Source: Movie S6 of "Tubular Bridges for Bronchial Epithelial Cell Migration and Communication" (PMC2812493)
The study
The authors culture primary human bronchial epithelial cells (EPs) alone, with aortic endothelial cells (ECs) or with lung fibroblasts, and use live and fixed-cell imaging to examine how epithelial cells contact one another. They call groups of epithelial cells EP islands.

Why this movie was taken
It is one of several live recordings of thin cell extensions and contacts in EP and EC co-cultures. The two cell types were seeded together at 2 EPs to 1 EC on gelatin-coated plastic, in mixed medium with 5% serum; no drug is mentioned for this movie. It is a single panel of phase-contrast light microscopy (inverted microscope, 10x lens, digital camera). There are no fluorescent markers, so colours do not report any molecule, and no label says which cells are EPs or ECs. The printed clock runs from 0 to 6 h; the frame interval is not stated. Scale bar 50 µm.

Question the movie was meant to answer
How do the cells, their thin extensions and their contacts with neighbouring cells behave over these hours?

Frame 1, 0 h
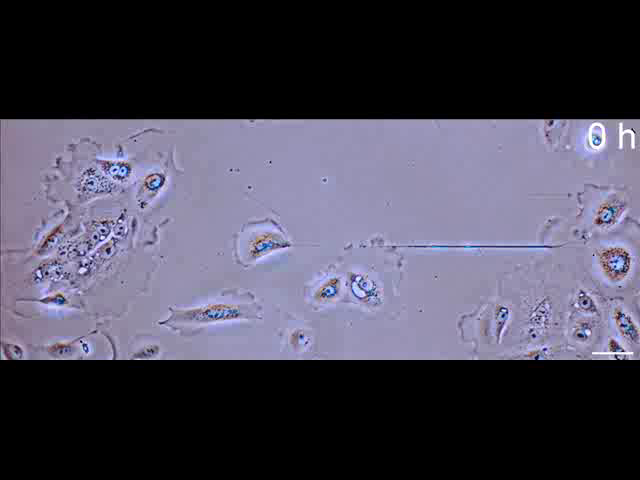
This is a sparse co-culture of human bronchial epithelial cells and aortic endothelial cells on gelatin. Epithelial cells normally adhere into sheets through cadherin-based junctions. At a free edge, actin polymerisation pushes out flat lamellipodia, while adhesions and actomyosin pull the cell body along. When touching cells part, or a cell leaves its rear attached, membrane and cytoskeleton can be drawn into thin strands; other strands grow outward from the cell. The movie asks which of these strands persist, and whether they connect cells or guide them.

At 0 h the cells are spread and apparently viable, with granular cytoplasm around the nuclei and thin ruffled margins. Some cluster in groups that are probably epithelial islands, on one side and in the opposite lower corner, while others lie alone or in pairs; shape alone cannot assign cell type. One striking extension, its dense part nearly 200 µm long, spans the cell-free gap between the broad lamella of a central pair and the cells near the opposite edge. Its straightness suggests it is under tension, and its strong phase contrast suggests a thick strand, perhaps lifted off the substrate. It tapers and bends at the far end beside a lamella, so whether it joins both sides is unresolved. A lone cell between the groups also has a fine process pointing toward it. How the strand formed, and whether it contains actin, microtubules or an open channel, cannot be read here.

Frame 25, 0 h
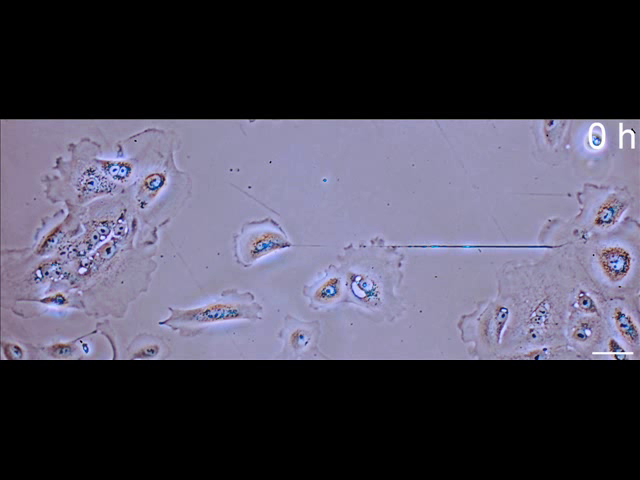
The cells show no real movement here: nuclei, granules, ruffles and the long strand all keep their positions while the clock stays at 0 h. Lamellipodia normally ruffle within minutes, so little or no culture time has probably passed, and this stillness says nothing about how stable the strand is. The thin margins seem to spread only because the compressed image is sharpening.

The clearer view does show how far the cells are already spread. In the large group, flat, probably actin-driven lamellae reach well beyond the granular cell centres and meet or overlap their neighbours, so the cells are in closer contact than they first appeared. The lone cell's fine process lies nearly in line with the long strand, with the central pair's ruffled margin between them. They could be parts of one earlier connection, but continuity is not visible. Other faint straight lines in cell-free areas could be cell remnants or scratches in the plastic.

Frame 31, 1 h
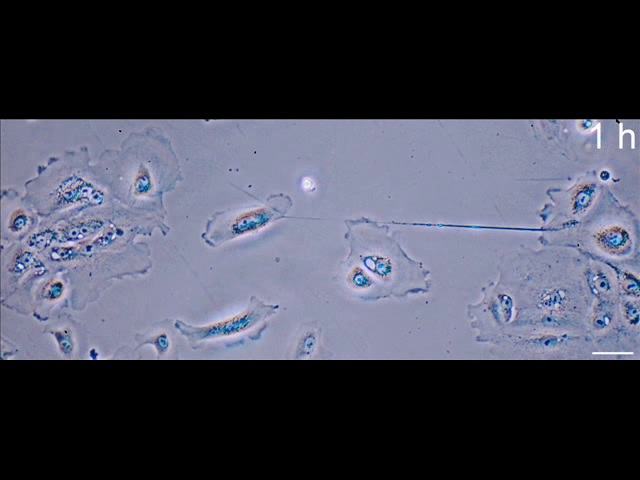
The long strand outlasts an hour of cell movement around it, so it is more durable than a passing protrusion. It stays straight and close to 180 µm in its dense part while the whole line sweeps roughly 20 to 35 µm sideways and tilts by 2 to 3 degrees. A strand glued to the gelatin could not sweep like this, so most of its length is probably free of the substrate and held under tension at its ends. Its far end now runs onto the ruffled margin of the upper cell of the opposite group, making attachment there more likely. The lone cell has moved about 40 µm, and its fine process has shifted with the strand and still lines up with it to within about a degree. This strengthens the idea of one connection, although the central pair's lamella reaches the line between them and continuity remains unproven.

That pair has drawn its nuclei closer together, begun to turn and reshaped its lamella, probably by actin-driven protrusion and actomyosin contraction. The large island stays cohesive while its cells rearrange; a tapered cell at its lower edge is now more compact, suggesting it withdrew its tail.

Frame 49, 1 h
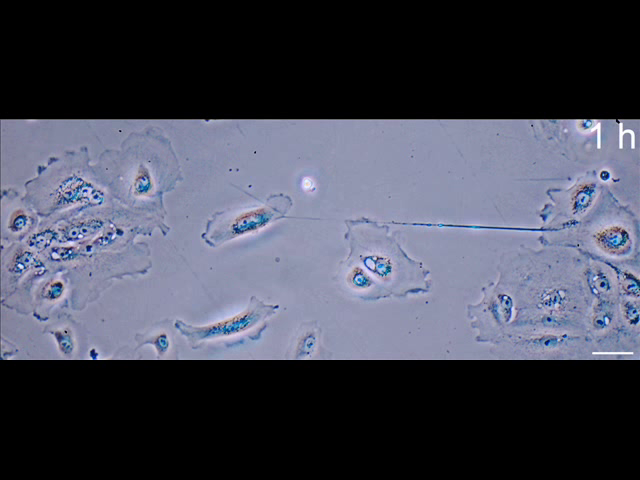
The cells and their extensions do not visibly change here. Every nucleus, granule cluster and lamellipodial edge keeps its place while the clock stays at 1 h. Living margins normally ruffle within minutes, so this is probably a repeated or near-simultaneous view, and it adds nothing to the evidence that the long strand is durable.

The held view does show how the lone cell relates to its fine process. The process leaves the cell beside a thin, rounded lamella facing the strand, while the opposite end carries another lamella with a dense, probably folded or ruffled edge. With lamellae at both ends, the cell's direction of travel is uncertain, so the process could be a trailing retraction fibre or a tether it is still pulling on. The process fades before reaching the central pair, leaving its continuity with the long strand unresolved.

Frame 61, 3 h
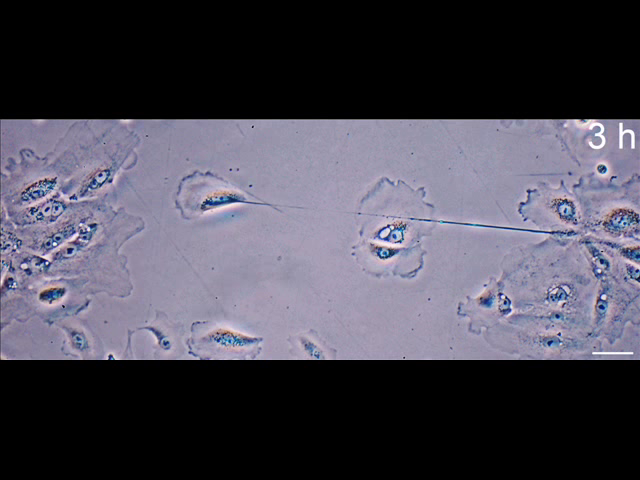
The lone cell is now clearly polarised and migrating away from the strand: a broad lamella leads toward the large island, while its body, about 35 µm from its 1 h position, is drawn into a tapered tail. This settles the earlier doubt about direction and makes that process a rear tether, probably stretched as the lamella pulls forward.

The tail and the long strand lie on one line, with a faint stretch between. The central pair has rotated and moved up until its lamella crosses that line, yet the strand runs straight past it. So, correcting my first note, the pair is probably not its anchor. A single, lengthening connection from lone cell to opposite group is now the best reading, probably taut and partly off the substrate, though continuity is still unproven.

The large island stays cohesive as its cells rearrange: an outer cell has moved inward beside its neighbours, and bright boundaries now separate several cells, suggesting closer, thicker contacts.

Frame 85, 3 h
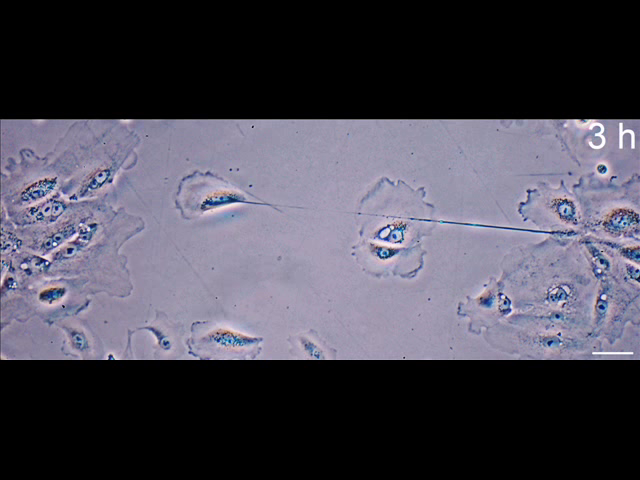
The cells do not visibly change: nuclei, granules, lamellar margins and strand all hold position while the clock stays at 3 h. Lamellipodia normally ruffle within minutes, so this is probably the same moment held, and it adds no evidence of durability.

The held view does qualify the single-connection reading. The strand is not uniform: over the central pair's lamella its dense cable gives way to a thin, beaded thread, which fades toward the lone cell's tail. A tether stretched by that cell could thin and bead this way, as retraction fibres and membrane tubes under tension do in other systems (PMC9950420), but the beads could also be carried material or remnants of a failing strand. Because the transition lies over the pair, some attachment there cannot be excluded. Two bright swellings on the dense cable keep the spacing of about 42 µm they had at 0 and 1 h, so that part has not been stretched measurably. The short line crossing the lone cell's tail is not part of the cell: it is the fixed faint mark already present at 0 and 1 h, a substrate scratch or shed fibre.

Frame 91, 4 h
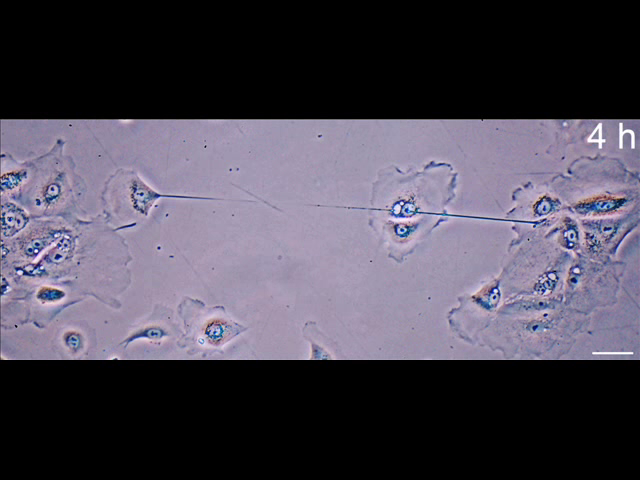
The lone cell has nearly reached the large island while still towing its tether. It has moved about 100 µm in an hour, and the span from its rear to the opposite group has grown from roughly 400 to 475 µm. The tether has not simply thinned along its whole length: the dense cable at the opposite group still covers at least 180 µm, and a new dense stalk of about 60 µm now trails from the lone cell. Membrane or cytoskeleton is therefore probably being fed in at the migrating cell's rear, although a faint stretch behind the stalk still hides continuity.

The central pair has moved until its upper nucleus lies at the strand, and the strand is now slightly bent there, by between 1 and 2 degrees, displaced about 3 µm in the direction the pair is travelling. The pair is therefore probably touching and pushing or dragging the strand, a lateral load that a taut, flexible cable would take up as a shallow kink. At the opposite group, the strand still ends among granular material where cells meet, despite their rearrangement, suggesting firm attachment there.

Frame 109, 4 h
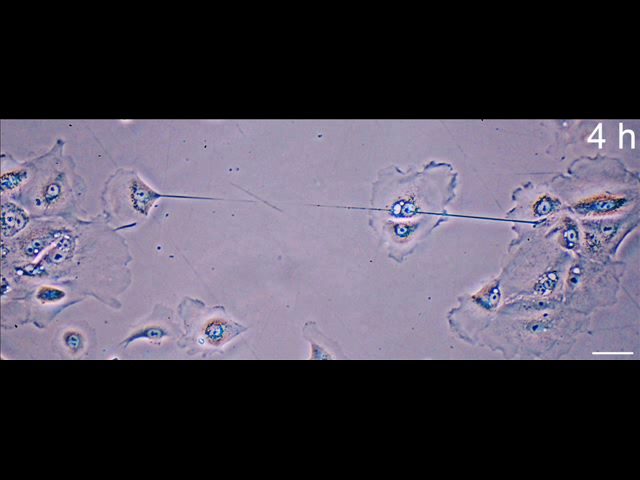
The cells and the tether do not visibly change: nuclei, granules, lamellar edges and the cable all hold position while the clock stays at 4 h. Lamellipodia normally ruffle within minutes, so this is probably the same moment held, and it adds no evidence of durability.

The held view does show how the tether's thickness is distributed. The lone cell's rear narrows into a dense stalk that thins away from the cell, and the opposite group holds the other dense segment, with the faint stretch and beaded thread between. Thick ends and a thin middle suit a strand drawn out between two separating cells. Two processes that overlap or have parted are less likely, because the lone cell's stalk and the beaded thread lie on one straight line across the faint stretch. The shallow bend lies exactly at the central pair's upper nucleus, so the strand is probably pressed against that cell, but whether it passes over or under it, and whether it adheres, cannot be read. The lone cell's lamella lies very close to the large island's margin, but no junction can be made out.

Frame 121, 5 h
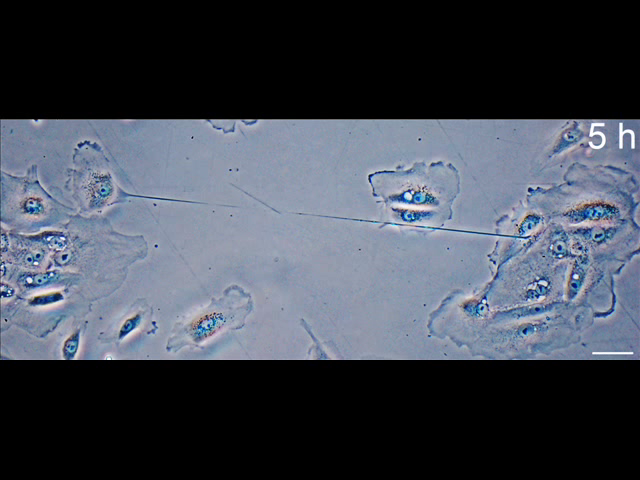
The tether now behaves as one taut, continuous line, and its anchor at the opposite group is probably beside one cell. The upper cell there has moved about 30 µm toward the gap, and the strand's end has moved with it, staying beside its granular body. As that end shifted, the whole line tilted together, including the segment at the lone cell's tail, and all its visible parts share one angle to within about 0.1 degree. This favours a continuous strand over two parted processes, although a faint stretch remains.

The central pair has moved across the line, so the strand now passes below both nuclei near their trailing margin, and the bend seen at the upper nucleus has gone. The pair therefore only pushed the strand aside for a time, and the strand sprang straight again, as an elastic cable under tension would. The pair's two cells have also flattened against each other: their bright contact seam has lengthened from about 45 to 60 µm.

The lone cell's lamella now meets or overlaps the large island. Its nucleus moved only about 50 µm, half the previous hour's distance, and the tether lengthened to roughly 500 µm. New cell contact, tether tension or turning of its ruffling front could explain the slowing; a mature junction cannot be resolved.

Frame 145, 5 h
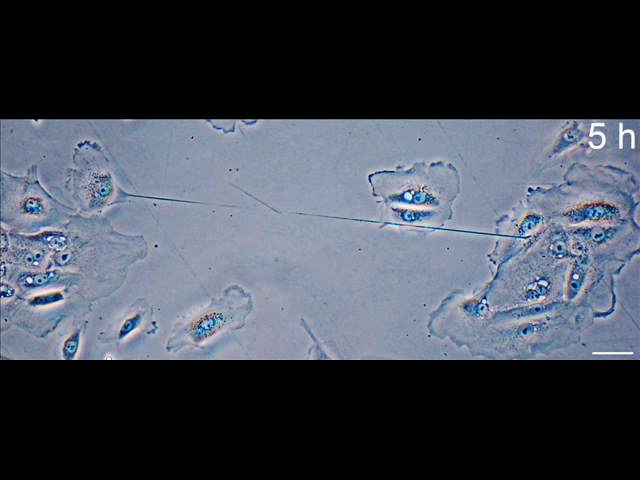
The cells and the tether do not visibly change: nuclei, granules, ruffled margins and the strand's end all hold position while the clock stays at 5 h. This is probably the same moment held, so it adds no evidence of durability.

The held view does refine the anchor. The strand passes the upper cell's leading lamella without joining its margin and ends in a short hook beneath the granular cell body, close to the seam with its neighbours. It therefore probably runs over the lamella and inserts near the thicker cell centre, but a neighbour at that seam could also hold it.

The end of the fixed scratch or shed fibre now touches the tether's line beside the faint stretch, after the line swept about 10 µm across it since 4 h. The line shows no kink there, so nothing suggests that the thread is caught. The faint stretch also lay well away from this mark at 0 h, so it is probably the strand's own thinnest part. Continuity to the lone cell is therefore likely but unproven.

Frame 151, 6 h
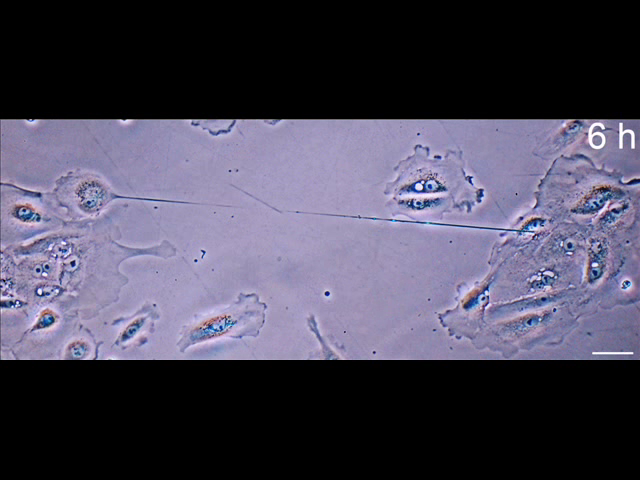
The tether outlasts the full 6 h and still lengthens slightly, from about 500 to 520 µm, though its pulling cell has slowed further. The lone cell's nucleus moved only about 16 to 20 µm, and the cell has become rounder, with a smaller lamella, against the large island. Contact inhibition, rising tether tension or loss of polarity could explain this.

The central pair has moved almost clear of the tether, which stays straight and unbroken there, so the pair was very probably never its anchor. Both visible segments tilted together again, by more than a degree, and remained on one line. Two pieces fixed separately to the dish would not be expected to do so, which makes one strand much the likelier reading, although its thinnest stretch is still not resolved.

At the opposite group, the upper cell has withdrawn its leading lamella. The tether's hook has straightened and its end now crosses the granular body, so it probably lies on the cell's upper surface; the true anchor remains unresolved.

The large island has advanced a narrow, flat-tipped extension into the gap while the lamella beside it withdrew, showing how local protrusion and retraction can shape a new process.

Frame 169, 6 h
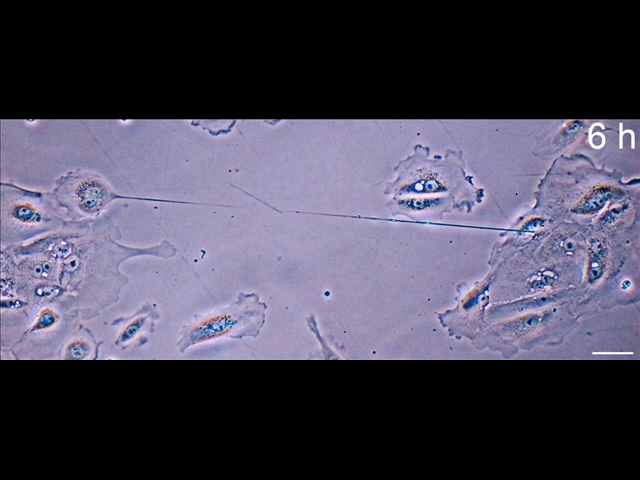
The cells and the tether do not visibly change: nuclei, lamellar margins, the island's narrow extension and the strand's swellings all hold position while the clock stays at 6 h. This is probably the same moment held, so it adds no evidence of durability.

The held view does show that the tether's two visible segments are collinear across the faint stretch, with no measurable change in angle where the thread passes the fixed scratch or fibre. A strand caught there would be expected to kink as its ends moved, so one taut strand, too thin in the middle to resolve at 10x, remains much the best reading; two separately anchored pieces are unlikely but not excluded. The dense part carries a few highly refractile swellings beside the central pair. These lie within a few micrometres of where they were at 5 h, so they show no net transport along the strand over that hour. They could be membrane bulges, carried material or attached debris, and faster movement between the hourly views would be missed.

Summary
Migrating cells in this sparse co-culture draw out a long, thin tether between a lone cell and a cell group across the gap, while neighbouring cells gather into sheets. Probably actin-driven lamellipodia pull the cells forward, and the tether behaves as a cable under tension. At 0 h its dense part is already nearly 200 µm long, so its formation was not recorded. By 1 h the whole line has swept 20 to 35 µm sideways without breaking. By 3 h the lone cell is polarised, moving toward the large island with the tether at its rear. It covers about 100 µm between 3 and 4 h, then about 50 and 16 to 20 µm in the next two hours, as it meets or overlaps the island. The whole span grows from roughly 350 µm at 0 h to about 520 µm at 6 h, and a new dense stalk appears at the lone cell's rear by 4 h. A central pair of cells crosses the tether's line between 1 and 6 h; it bends the tether slightly at 4 h, and the line is straight again by 5 h. At the opposite group, the upper cells close up against a neighbouring sheet, already spread at 0 h, by 3 to 4 h and stay there while the cells rearrange.

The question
The movie answers partly. Cells move, rearrange and ruffle, yet one long extension persists for 6 h, lengthening, sweeping and tilting as the cells at its ends move (0, 1, 3, 4, 5 and 6 h). The 4 to 6 h frames show the central pair touching and passing it without acting as its anchor. Cells also form broad contacts: the lone cell reaches the large island by 5 h, the opposite group closes up, and the central pair's contact seam lengthens from about 45 to 60 µm between 4 and 5 h. A single continuous strand is much the best reading, because its visible parts stay on one line through every tilt from 4 to 6 h on the lone cell's side of the pair; a faint, unresolved stretch leaves it unproven. In other systems such bridges arise either by outgrowth or when touching cells move apart (PMC13237313); this strand's origin, content, exact far anchor and parent cell types cannot be determined, and one such strand cannot show how common they are.

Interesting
1. The central pair deflects the tether only slightly and briefly: 1 to 2 degrees, about 3 µm, at its upper nucleus at 4 h, gone at 5 h. The tether is probably suspended, elastic and little hindrance to migration. I am fairly confident of the bend, less of the contact. Confocal z-stacks would show whether it passes over or under the cells; laser cutting, followed by recoil and any change in the lone cell's speed, would test tension and continuity.

2. The tether's extra length is probably supplied at the lone cell's end. Two swellings on the dense part stay about 42 µm apart from 0 to 3 h, and by 4 h a dense stalk has been added behind the lone cell, so the far part is not simply stretched. Confidence is moderate, because focus also affects how dense a strand looks. Bleached marks on a membrane or actin reporter would test it.

3. The central pair turns by roughly a quarter-turn between 0 and 4 h, carrying its vacuole-bearing cell from beside its partner to above it, then stops turning while it travels on, about 150 µm over the movie. Epithelial groups rotate together on micropatterns and in free colonies in other work (PMC9943890), but here the turn may simply put one cell in the lead. Confidence is moderate with hourly views. Faster imaging with cadherin blockade would test it.

4. The large island's narrow, flat-tipped extension appears between 5 and 6 h as the adjacent lamella withdraws. It may be an early stage of a long process, or only a transient protrusion. Confidence in that fate is low. Longer imaging with actin and microtubule reporters would test it.

